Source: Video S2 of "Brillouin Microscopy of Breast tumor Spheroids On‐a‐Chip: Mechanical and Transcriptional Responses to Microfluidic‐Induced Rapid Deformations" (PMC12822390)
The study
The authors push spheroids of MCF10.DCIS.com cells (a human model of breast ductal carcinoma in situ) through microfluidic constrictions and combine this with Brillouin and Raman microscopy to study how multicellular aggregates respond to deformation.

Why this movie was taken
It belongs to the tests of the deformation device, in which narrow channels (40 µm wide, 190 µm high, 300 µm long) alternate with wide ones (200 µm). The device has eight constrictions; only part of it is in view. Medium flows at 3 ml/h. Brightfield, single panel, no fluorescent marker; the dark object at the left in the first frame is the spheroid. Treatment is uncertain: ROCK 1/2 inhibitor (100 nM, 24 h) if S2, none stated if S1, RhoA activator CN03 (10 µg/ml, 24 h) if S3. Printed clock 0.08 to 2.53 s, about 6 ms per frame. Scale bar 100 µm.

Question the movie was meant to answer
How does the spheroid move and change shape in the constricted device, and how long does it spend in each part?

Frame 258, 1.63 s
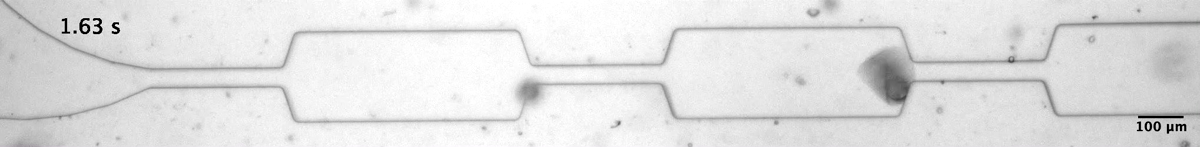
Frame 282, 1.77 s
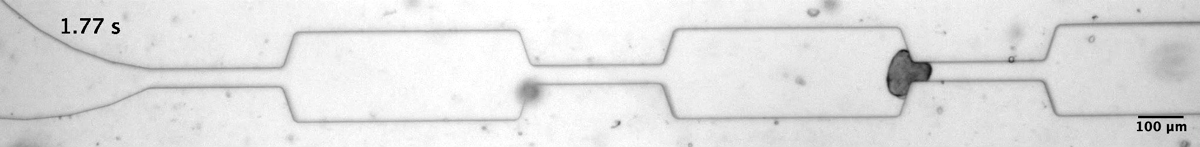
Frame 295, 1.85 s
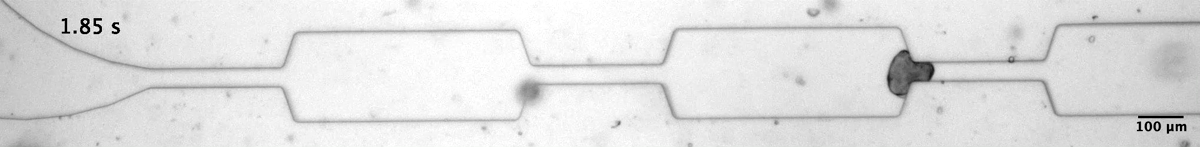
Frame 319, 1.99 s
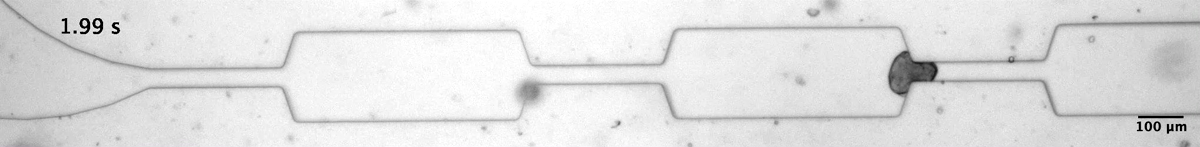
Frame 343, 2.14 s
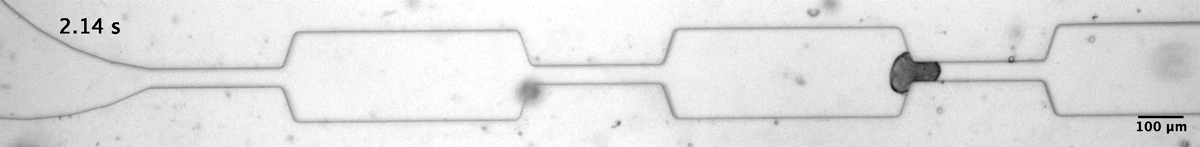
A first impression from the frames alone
The same spheroid passes one constriction in about 0.04 s, then jams for about 0.8 s at the next because it arrives turned. Seen: after the second constriction the cell mass leaves the axis, tilts (blurred at 1.63 s), and by 1.65 s lies with its roughly 115 µm side across the third mouth. It stalls there until about 2.46 s, whereas it met the second mouth lengthwise at about 65 µm wide and hardly slowed. Known: entry resistance depends on how much an object must narrow. Inference: residence time in serial constrictions is set partly by a history-dependent orientation, so a long stay need not mean stiffer tissue and a short one need not mean softening. Pressure and off-axis position also differed.

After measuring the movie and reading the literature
A stretched tumour ball jams when turned sideways
In one movie, a ball of tumour cells stretched by two narrow channels slipped into the second in a few hundredths of a second, but ended up sideways across the mouth of the third and was stuck there for about 0.8 seconds.

One sideways jam in six arrivals at a second or third mouth (three spheroids, three movies): that is the whole count. The tests that would show cause, many arrivals at matched width, a pressure record and faster frames, cannot be run here.

A spheroid that has passed one narrow channel comes out as a rod and has no time to round up. The paper stresses the benefit: spheroids jam at the first mouth, then, shape-adapted, move faster. This movie holds an exception.

The spheroid sits at C1 for at least 1.4 s. It crosses the wide chamber tilted 10° and 26 µm off axis, puts its nose into C2 and is inside in 2-3 frames. It brakes there, from about 40 to 8 mm/s, but does not stall. It leaves C2 as a rod, tilted 13° and 37 µm off axis. One frame later a sharp nose lies at the lower shoulder of C3 under a fan of blur; in the next the mass lies across the mouth, 131 µm wide, long axis 89° from the flow. So it arrived tilted and turned at the mouth. It creeps in for about 0.84 s and emerges as a rod again (149 by 58 µm). That the shoulder turned it is inferred from one blurred exposure.

For: approach speed was equal before C2 and C3, the wall ring in C3 lies beyond the jammed front, and about three frames are too few for rounding. The other five arrivals, all lengthwise, were quick.

Against: the wider face at C3 held for less time than C1, and at the same 98 µm width C1 still needed 1.43 s while C3 needed 0.16 s. Similar chamber tilts (10-11°) passed quickly. Travel inside C2 was faster than inside C3, so a pressure difference after the C1 jam stays possible. Width and tilt are therefore not sufficient, and entry time in general is not explained.

The paper's drug comparison uses C1 only, where spheroids arrive nearly round; this event does not touch it. It could touch later-channel data, but the 1X C3 bar looks too tight to hold even one such event, so it is probably rare. Whether it bears on the fifth-cycle rise is untested.

The paper plots transit by channel but does not mention a sideways jam in the passages read; Figs S2 and S5 were read as legends only. Nearest other paper opened, PMC11949850, covers spheroid entry at a constriction without sideways arrival. What remains new is one well-seen event and a modest suggestion: record pose at C2 and C3 and show single values.

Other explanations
1. Pressure or flow differed between C2 and C3 (about 15% as main cause): SEEN against, equal approach speeds within about 10%. For: pressure stored upstream during the C1 jam may have helped C2; speed inside C2 (22-43 px/frame) exceeded that inside C3 after release (15-24). Pressure was not recorded, so it stays open.
2. Debris or a defect narrowing C3 (about 5%): a small ring at about x = 1011 lies beyond the jammed front (925-959) and was later passed at 15-24 px/frame. Unseen defects in depth are not tested.
3. Regained roundness or stiffness between C2 and C3 (about 3%): about 3 frames apart, still a rod at 257; the paper gives 10-20 s for rounding.
4. Splice or repeated frames (about 2%): consecutive differences are nonzero in frames sampled up to 291 (the printout of a check stops there); the clock and creep continue smoothly after.
5. Shape or turning in the unseen vertical direction: not testable from one view.

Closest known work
Nearest opened: PMC12822390 (source). Same: device, rod shape after C1, transit by channel. Left as new: one spheroid lying sideways across C3 for 0.84 s.
PMC11949850 (opened, keyword passages): ovarian cancer spheroids at a constriction, entry time, asymmetric cell flows, slow recovery; no serial mouths or sideways arrival in the passages read.
PMC6592940 (opened; keyword search returned little): microgels clogging multiple constrictions; no orientation passage found, paper not read in full.
PMC13197843 (opened by keyword, no match): tumour clusters at bifurcations, dissociation.
Abstract only: PMC7870973 (particle shape and clogging, rigid grains), PMC8032800 (capsules in a constricted capillary).
In 10 searches of titles and abstracts I found none on a spheroid stretched by one constriction and jammed sideways at the next; work outside the open collection was not searched.

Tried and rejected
Width alone as predictor: rejected (98 µm: 1.43 s left at C1, 0.16 s at C3). Chamber tilt alone: not predictive (10-11° also passed). Lower arrival flow: not supported by approach speed. Ring or blob as obstruction: rejected on position. Automatic wall finding in the chambers of s001 and s004 failed, so its offsets there are not used; the rough values quoted come from centroids against channel centres. Trap movies give no test of serial mouths.

